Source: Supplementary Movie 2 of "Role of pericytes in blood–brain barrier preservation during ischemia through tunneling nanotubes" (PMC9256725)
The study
The authors co-culture human brain pericytes or endothelial cells with human astrocytes, in normal conditions or after stress to the astrocytes, and use live and confocal fluorescence microscopy to ask whether and how these cells exchange organelles.

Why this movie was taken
It belongs to the basic description of unstressed pericyte-astrocyte co-cultures. Primary astrocytes were stained with CellMask Orange, a plasma membrane dye (shown in blue; within a few hours it is also taken up into intracellular vesicles). Primary pericytes were stained separately with MitoTracker Deep Red, which labels mitochondria depending on their membrane potential (red), and washed for about 24 h to limit dye leakage. The two were then seeded together at low density. Live widefield time-lapse, single view, two colours merged. The text places this movie about 1 h after seeding; frame interval and scale are not given, and no clock is printed. Matching to the movie number relies on the file caption and order.

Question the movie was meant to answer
Where are the labelled pericyte mitochondria relative to the two cell types, and how, if at all, do they move over time?

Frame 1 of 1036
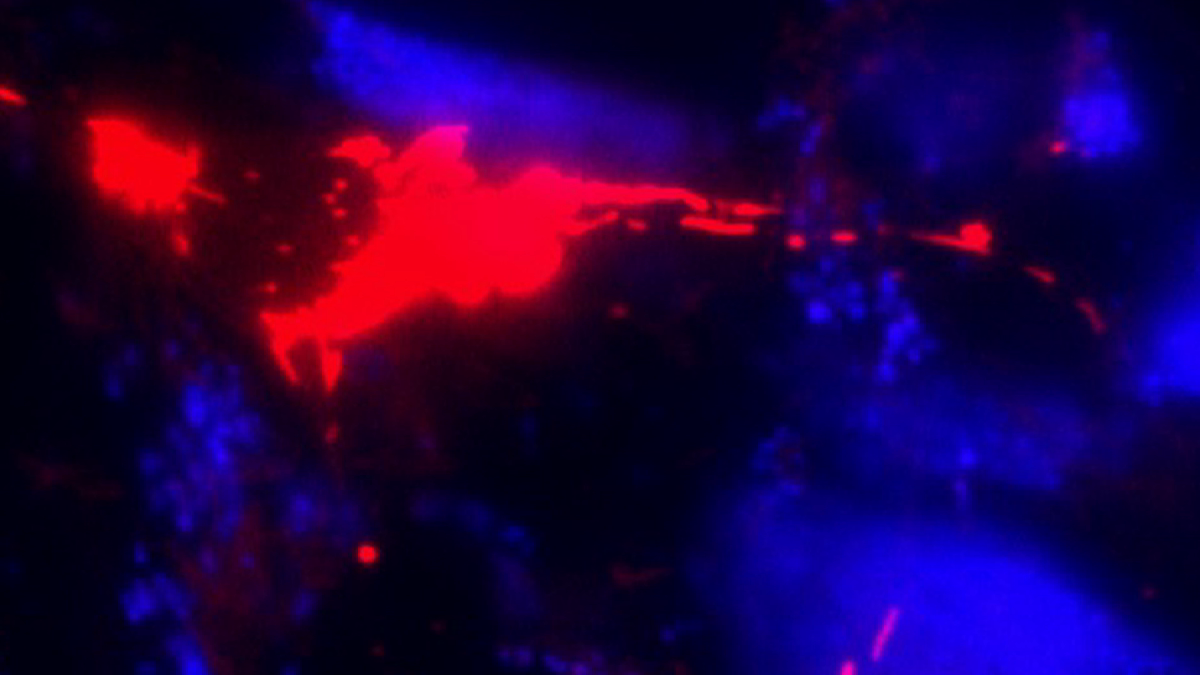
Human pericytes and astrocytes, neighbours at the blood-brain barrier, are settling together here without imposed stress, and the question is whether pericyte mitochondria stay in their own cell or reach the astrocytes. In a pericyte, mitochondria form a perinuclear reserve, and in other cells kinesin and dynein motors carry them from there along microtubules into processes, where they supply ATP and buffer calcium. MitoTracker shows this layout: a dense mass, too bright to resolve individual organelles, curves around a dark rounded area that is probably the nucleus, with a second cluster on its far side, perhaps the same cell's.

From the mass, the pericyte appears to send out a long, thin process, whose membrane is unlabelled but whose course is traced by mitochondria, crowded at its base and spaced in single file farther out. That line passes among astrocyte vesicles that have already internalised CellMask, while thicker astrocyte bodies lie out of focus as a diffuse glow.

A few mitochondria-like rods and dots lie apart from the mass, including a rod over one astrocyte body. They could be inside that astrocyte, in an unseen pericyte process, or above or below it, since widefield overlap cannot separate these. Faint MitoTracker signal near the vesicles may be leaked dye. Movement remains to be seen.

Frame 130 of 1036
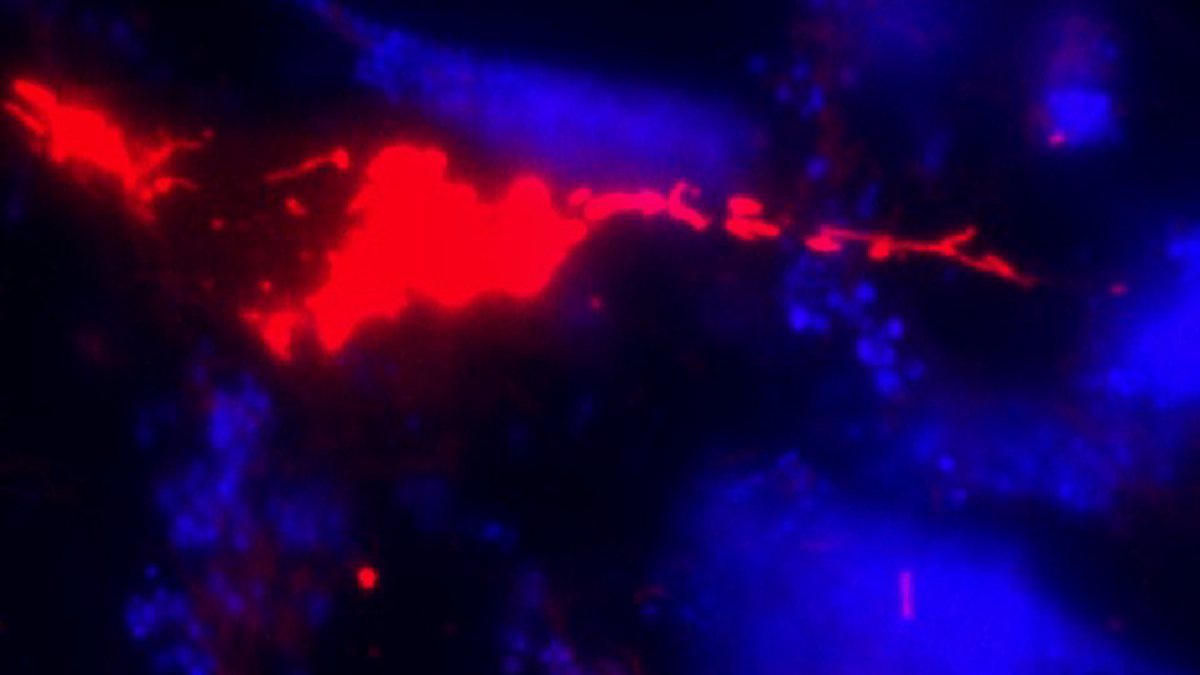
The pericyte is rearranging mitochondria within its own territory while the perinuclear reserve stays largely intact. Along the thin process, spaced rods bunch into clumps separated by changing gaps, and the outer clump then lengthens into a forked chain. Motors pulling individual mitochondria both ways, with pauses, would explain this, perhaps helped by fusion or fission, but touching organelles look the same as fused ones here. The chain lengthens outward partly because the nearer outlying rod is drawn in and joins its tip. The farthest rod divides or separates into two pieces, of which only a faint dot remains near the far astrocyte, so there is exchange at the tip but no net delivery.

The second cluster stretches away from the main mass, mostly late in the interval, while short rods reach from it toward the dark area. Small mitochondria change position across that area, consistent with thin cytoplasm over or under a nucleus and strengthening the one-cell reading.

Over the large lower astrocyte, a bright rod runs out of the field; a similar rod then comes back in along nearly the same line and moves quickly up over the cell. That two-way run fits motor transport along a fixed track, but whether the track lies in that astrocyte or in an unseen process above or below it is unresolved, so transfer is not shown.

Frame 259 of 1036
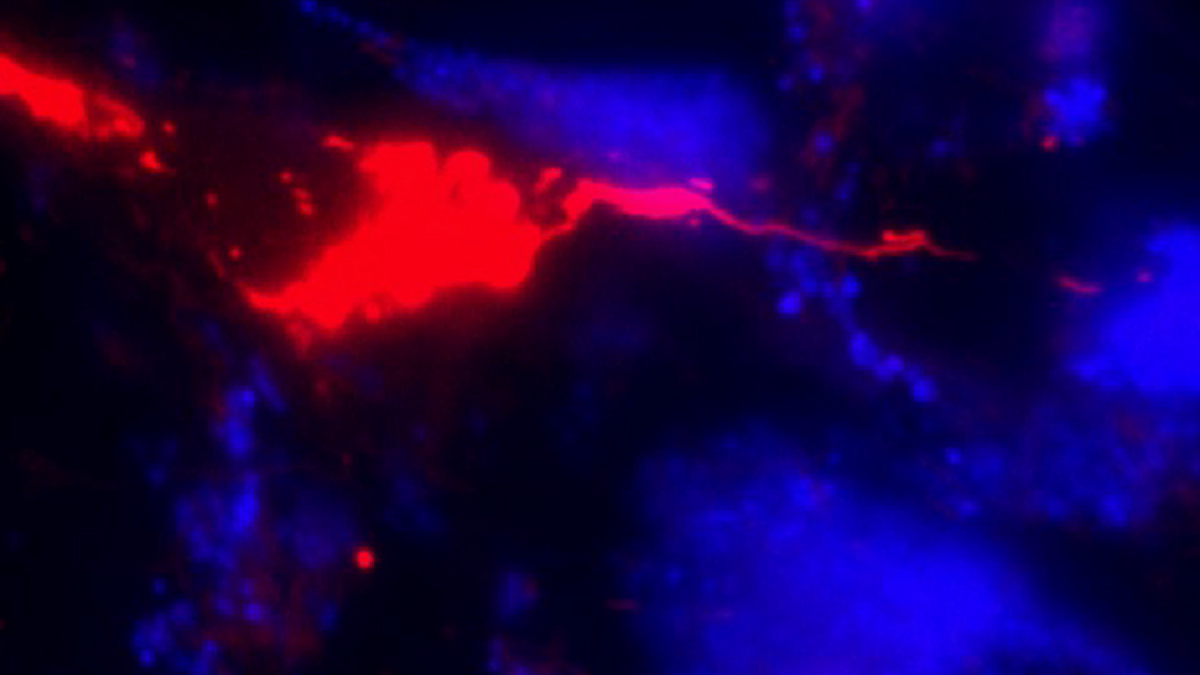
The pericyte is turning its beaded process into a more continuous mitochondrial track, and the track's outer tip releases a mitochondrion outward. The separate clumps near the base gather into a thick segment, and a thin thread then bridges the gap to the outer chain. Fusion could do this, but so could motors stretching organelles or packing them end to end. The junction with the perinuclear mass opens, then a slender strand spans it again, so supply from the reserve looks intermittent.

Early in the interval the chain's tip bends, and its end separates as a short rod that moves outward to the edge of the far astrocyte while the chain behind it shortens. There it briefly lies end to end with the dot already present. The dot then runs on over that astrocyte and turns back toward the rod. Outward release and two-way running fit motor transport in a distal stretch of pericyte process that is not labelled; nothing shows either organelle crossing a membrane.

The second cluster moves farther from the mass, which tapers at its near pole. One cell spreading or two cells separating would both fit.

Over the lower astrocyte, the rod shuttles back and forth and is replaced by two short pieces, which part, meet and part again before mitochondria leave at the field's edge. Fission or a second organelle arriving would both explain this, and their host cell remains unresolved.

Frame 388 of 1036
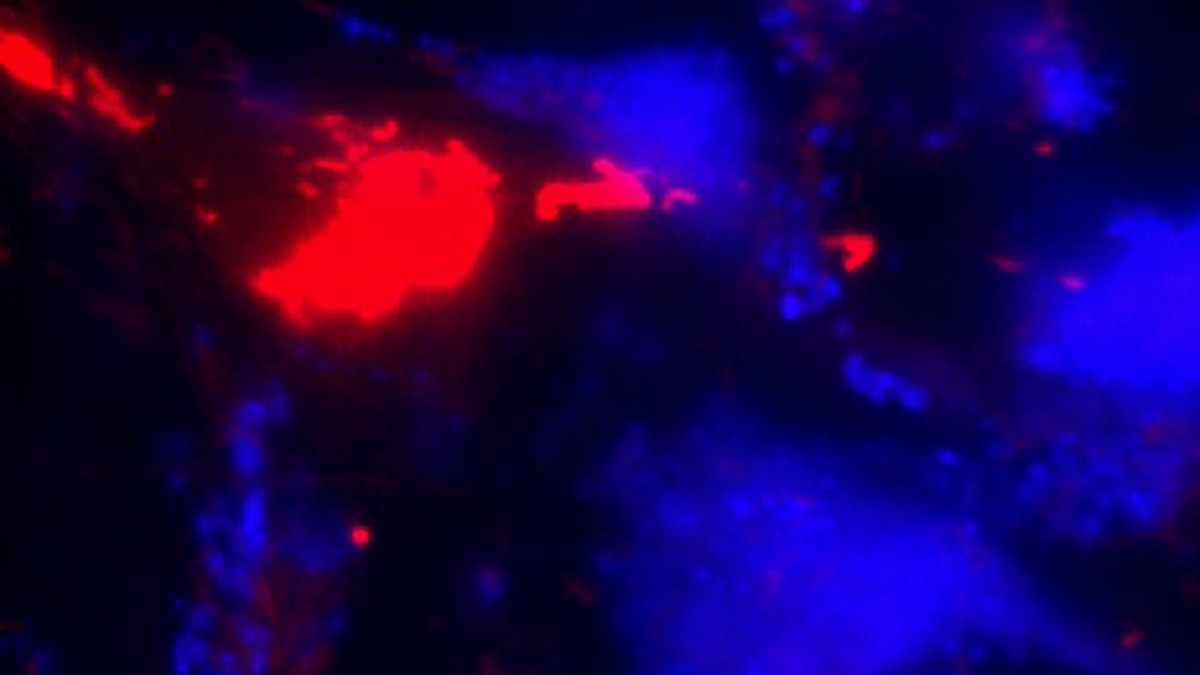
The pericyte's mitochondrial track comes apart, and the net trend is toward compaction rather than outward supply. The thin thread to the outer chain goes first; the chain then folds into a compact clump that ends slightly closer to the cell body. At the base, a small mitochondrion briefly fills the gap before it widens. Fission, or retraction of stretched organelles by dynein-based transport, could do this. The neighbouring segments stay in view, making simple focus loss less likely. The membrane is unlabelled, so the process itself may still be intact.

The perinuclear mass draws in its process-facing side and becomes smoother, while more separate rods appear along its nuclear side. The reserve is thus tightening in one place and loosening in another. The second cluster splits into a dense part and a looser strand.

Beside the far astrocyte, the rod released earlier takes in the returning dot, by contact or fusion, and bunches up. It then draws out and separates into two: a faint inner piece displaced toward the pericyte and a brighter outer piece. Meanwhile that astrocyte's edge spreads toward the pericyte, so it comes to overlap the outer piece mainly by its own advance. Outward and inward pulling on one organelle, followed by fission or separation, would fit. No transfer is visible.

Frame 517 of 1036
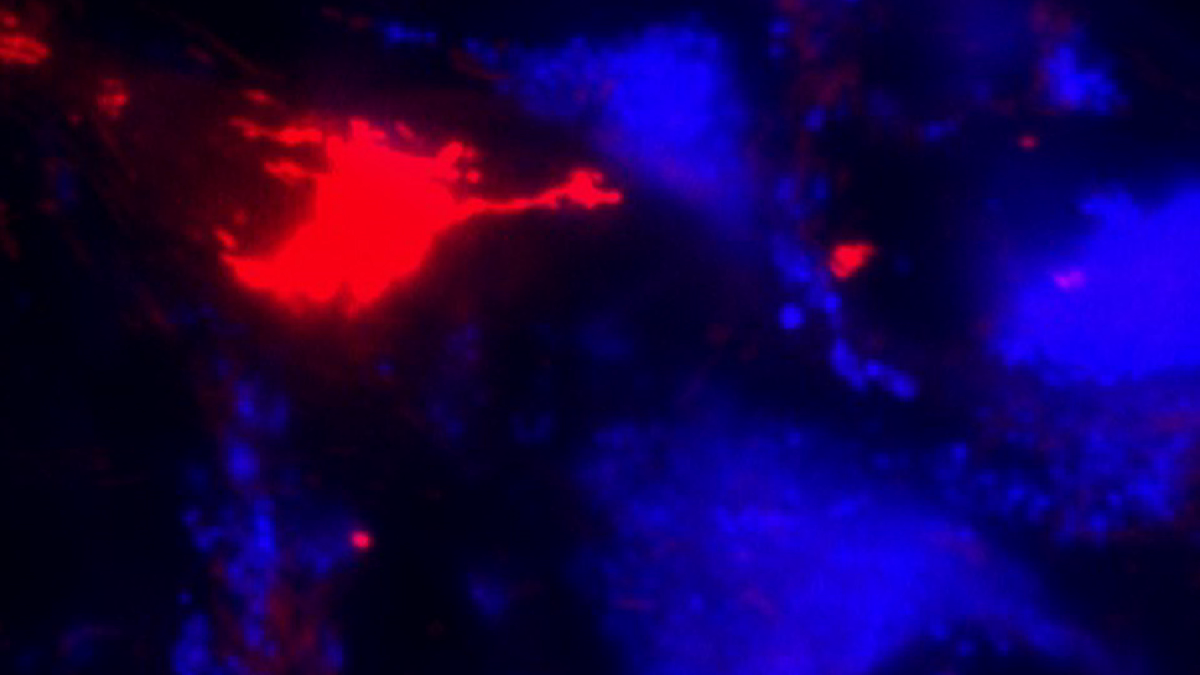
The pericyte is relinking its mitochondrial track to the perinuclear reserve, so the inner break was temporary. A small mitochondrion and short pieces occupy the gap first; a thin strand then spans it, and its base broadens into the mass. The outer end does not advance. Instead, the mass shifts away from it and its rounded side becomes a taper, suggesting that the strand is partly drawn out between them. Motor pulling, fusion or end-to-end packing could each contribute. The former outer part of the track is not rejoined: it stays as a compact clump beside the astrocyte vesicles, drawing in its short tail. On the nuclear side, the reserve loosens into longer strands.

The second cluster breaks into smaller, dimmer clumps as it leaves view; dispersal, focus change or dye loss could explain this.

Beside the far astrocyte, the two pieces stay apart for much of the interval, then the inner one moves back outward and merges with or disappears beside the outer one. The remaining small mitochondrion nearly holds its place while that cell's edge spreads past it. Its path can be followed back to the tip of the pericyte's track, which supports a pericyte origin. Engulfment is possible, but so is a stretch of pericyte process lying over or under the astrocyte, so transfer remains unproven.

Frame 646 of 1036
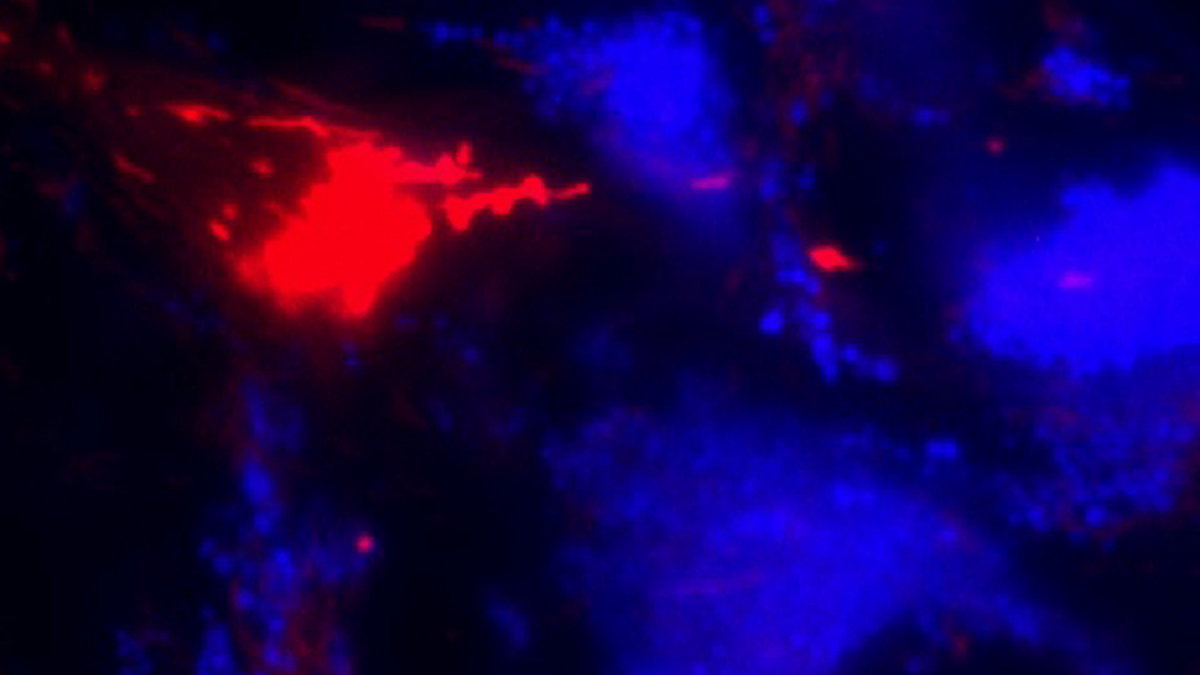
The pericyte's track releases a mitochondrion from its outer tip, the clearest outward movement here, though the bulk of the track does not advance. The inner end parts from the perinuclear reserve first, leaving a bulbous end and a gap that later narrows without clearly closing. At the outer end, one prong of the forked tip lengthens into a hook and separates. The freed mitochondrion hovers beside the tip, straightens into a rod, pauses, then jumps outward over the edge of the nearer astrocyte and goes on to that cell's far margin before slowing. Fission or simple separation followed by kinesin-driven runs in an unseen pericyte process would fit; the rod's depth relative to the astrocyte is unresolved. Meanwhile the chain shortens, thickens and becomes wavy, probably as tension eases after the break.

On the nuclear side, the reserve loosens, sending long rods away from the track.

The clump beside the vesicles reshapes in place. The mitochondrion over the far astrocyte changes from irregular to rod-like and stays within that cell's outline, so it could be inside, but overlap still cannot be excluded.

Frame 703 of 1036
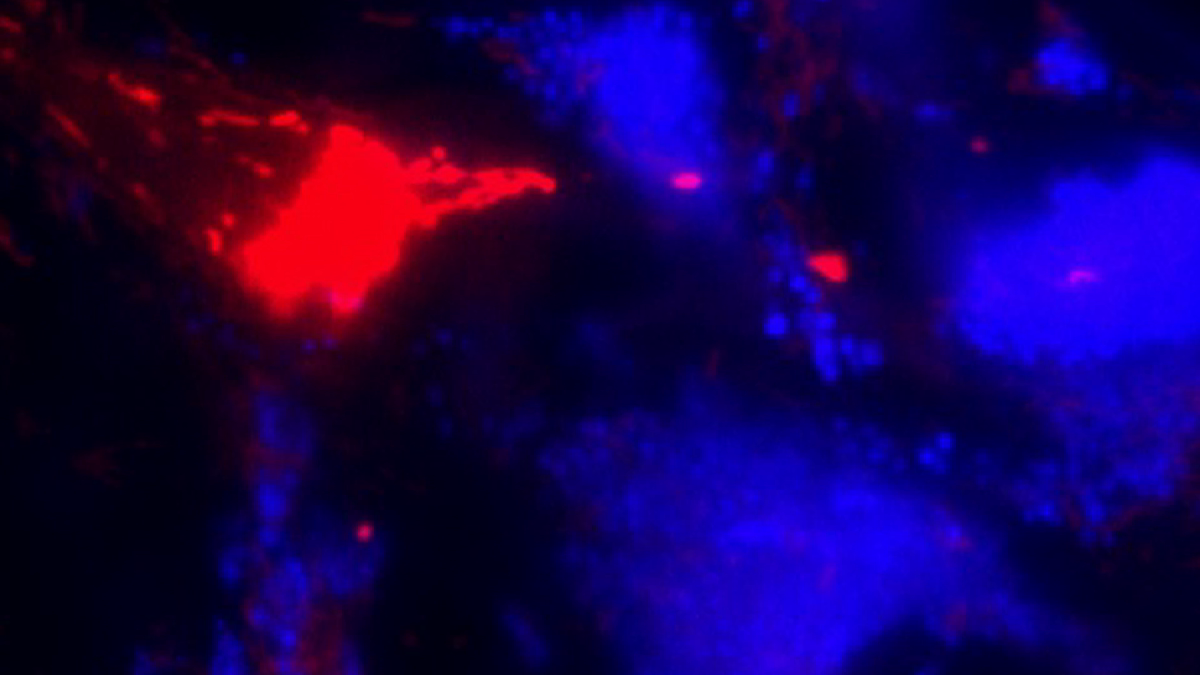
The pericyte is pulling its mitochondrial track back into the perinuclear reserve. The gap left by the earlier break narrows to a slit and then closes as the bulbous inner end joins the mass. A second strand from the reserve then lengthens beside the track and meets it near the tip, leaving a narrow slit between them. The outer end draws back and becomes blunt, farther than the reserve itself shifts, so the track really shortens. Inward dynein-based transport, or retraction of the process itself, could drive this. Fusion is possible, but the strands may only touch.

On the nuclear side, rods move farther from the mass, so the reserve still feeds its opposite pole.

The rod over the nearer astrocyte stops advancing, shortens to an oval and shifts back, partly with that cell. This weakens the case for sustained outward delivery. The mitochondrion over the far astrocyte bends but stays within its outline, so its host remains unresolved.

Small CellMask-positive vesicles come to overlap the reserve's lower edge; dye uptake by the pericyte or an underlying astrocyte process could explain this.

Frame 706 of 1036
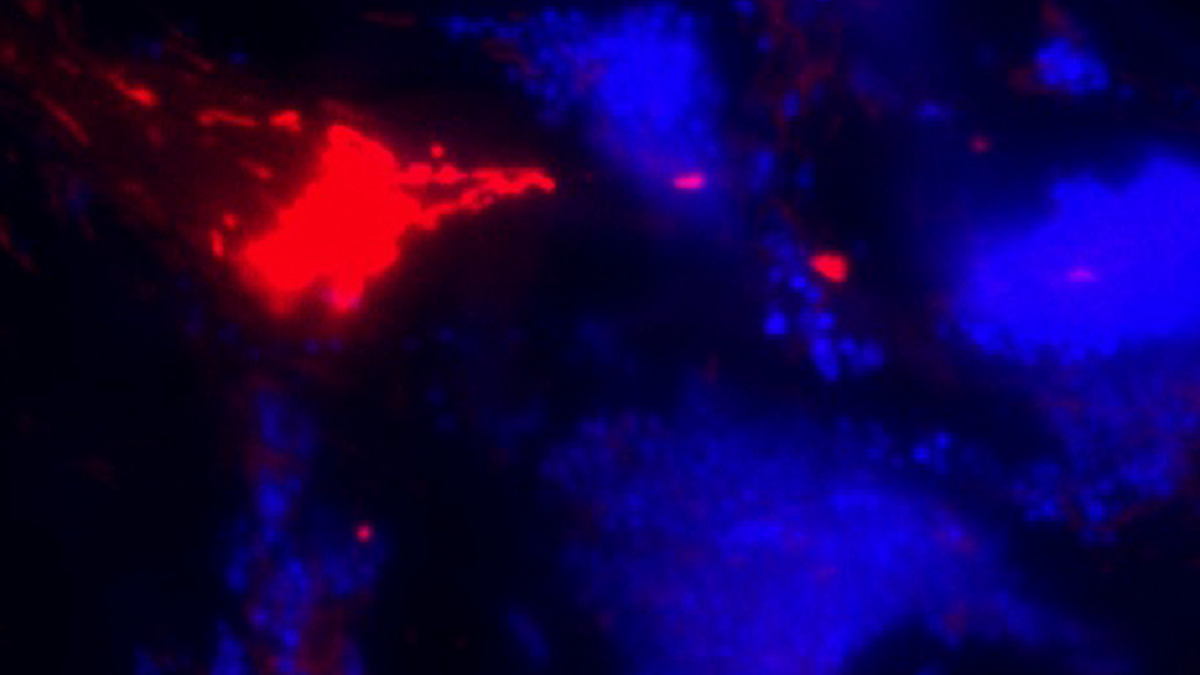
The pericyte and astrocytes do not visibly reorganise over these three frames. The mitochondrial track still joins the perinuclear reserve as two closely set strands, its blunt tip holds position, and the compact clump stays beside the astrocyte vesicles. The pericyte's reshaping of this track is therefore slow compared with the frame interval. Both dyes dim together across the whole field here, so the reserve's slightly smaller outline is not a loss of mitochondria.

The mitochondria overlapping the two astrocytes also keep their places. The one over the nearer astrocyte looks slightly longer and the one over the far astrocyte slightly straighter, but changes this small could be a slight tilt or focus shift and are not evidence of transport. Staying put fits a docked or confined organelle, but three frames are too few to distinguish that from a brief pause, and their host cells remain unresolved.

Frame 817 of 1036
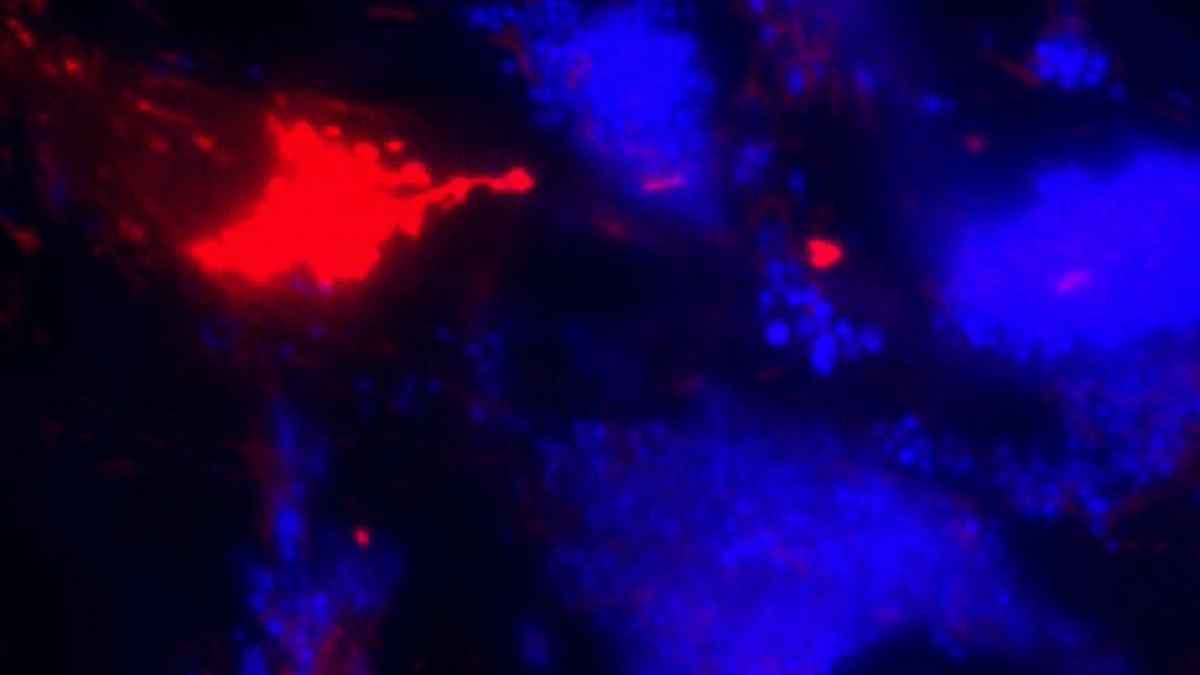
The pericyte shifts its reserve and mitochondrial track together toward the nuclear pole, while the track itself thins. Early on, the upper strand detaches near the outer end and shortens to a hooked stub on the perinuclear reserve, while the lower strand persists as a narrow thread with a bulbous tip. This parting suggests that the strands touched or were only briefly fused. The tip thickens first and later recedes about as far as the reserve does, so movement or contraction of the whole cell explains this better than mitochondria being reeled in along the process.

The reserve extends a pointed lobe away from the track and meets small mitochondria near its margin, in keeping with the shift toward that pole.

The rod over the nearer astrocyte moves outward, then back toward the pericyte, partly with that astrocyte, ending longer and dimmer. A faint mitochondrion-like streak appears between it and the pericyte and creeps outward, but its origin is unclear: a dim pericyte mitochondrion out of focus and leaked dye in another cell would both fit. The mitochondrion over the far astrocyte reorients repeatedly within that cell's outline, so it is mobile locally but its host remains unresolved. No transfer is visible.

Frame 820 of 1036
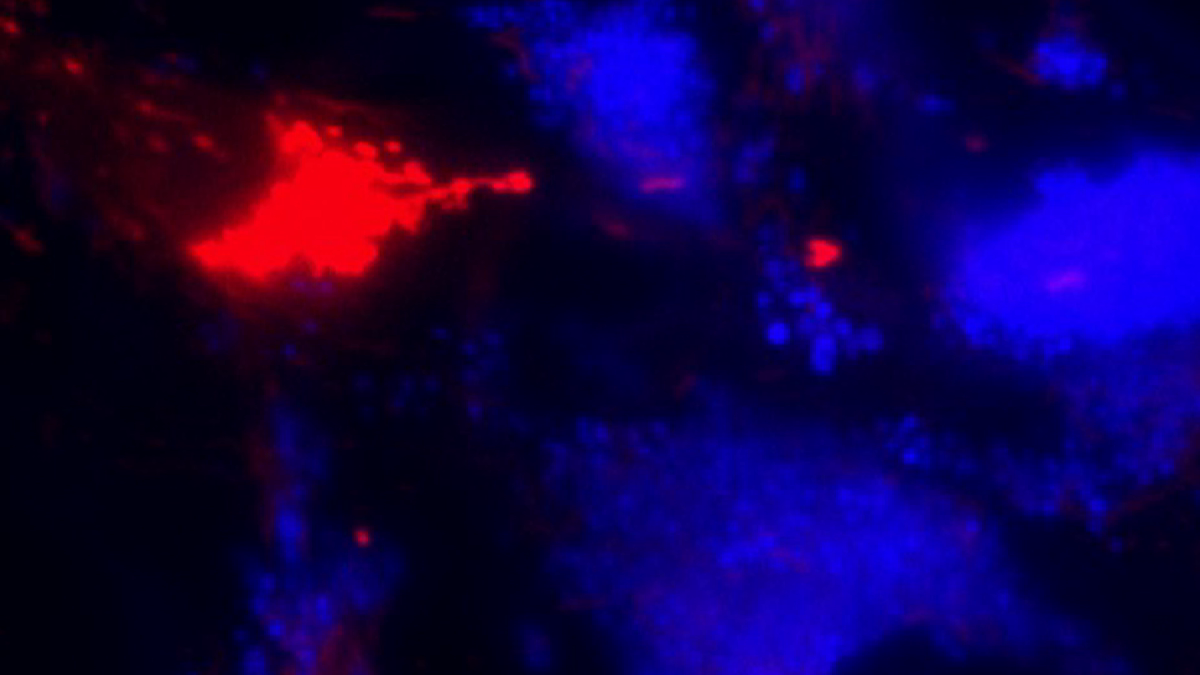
The pericyte and astrocytes stay essentially as they were over these three frames. The pericyte's thin mitochondrial thread still joins its bulbous tip to the perinuclear reserve, and the tip neither recedes nor advances. The hooked stub looks a little thinner and the reserve's margin slightly drawn in, but both dyes dim together across the whole field at this moment, so these outlines do not report organelle loss. The track's retreat is therefore slow or intermittent on this timescale, as it was during the earlier short interval.

The mitochondrion over the far astrocyte remains within that cell's outline, with no directed transport. The rod over the nearer astrocyte and the compact clump beside the vesicles hold their places. Weaker CellMask signal in all the astrocytes belongs to the same dimming and not to vesicle loss. Nothing here resolves which cell hosts the outlying mitochondria.

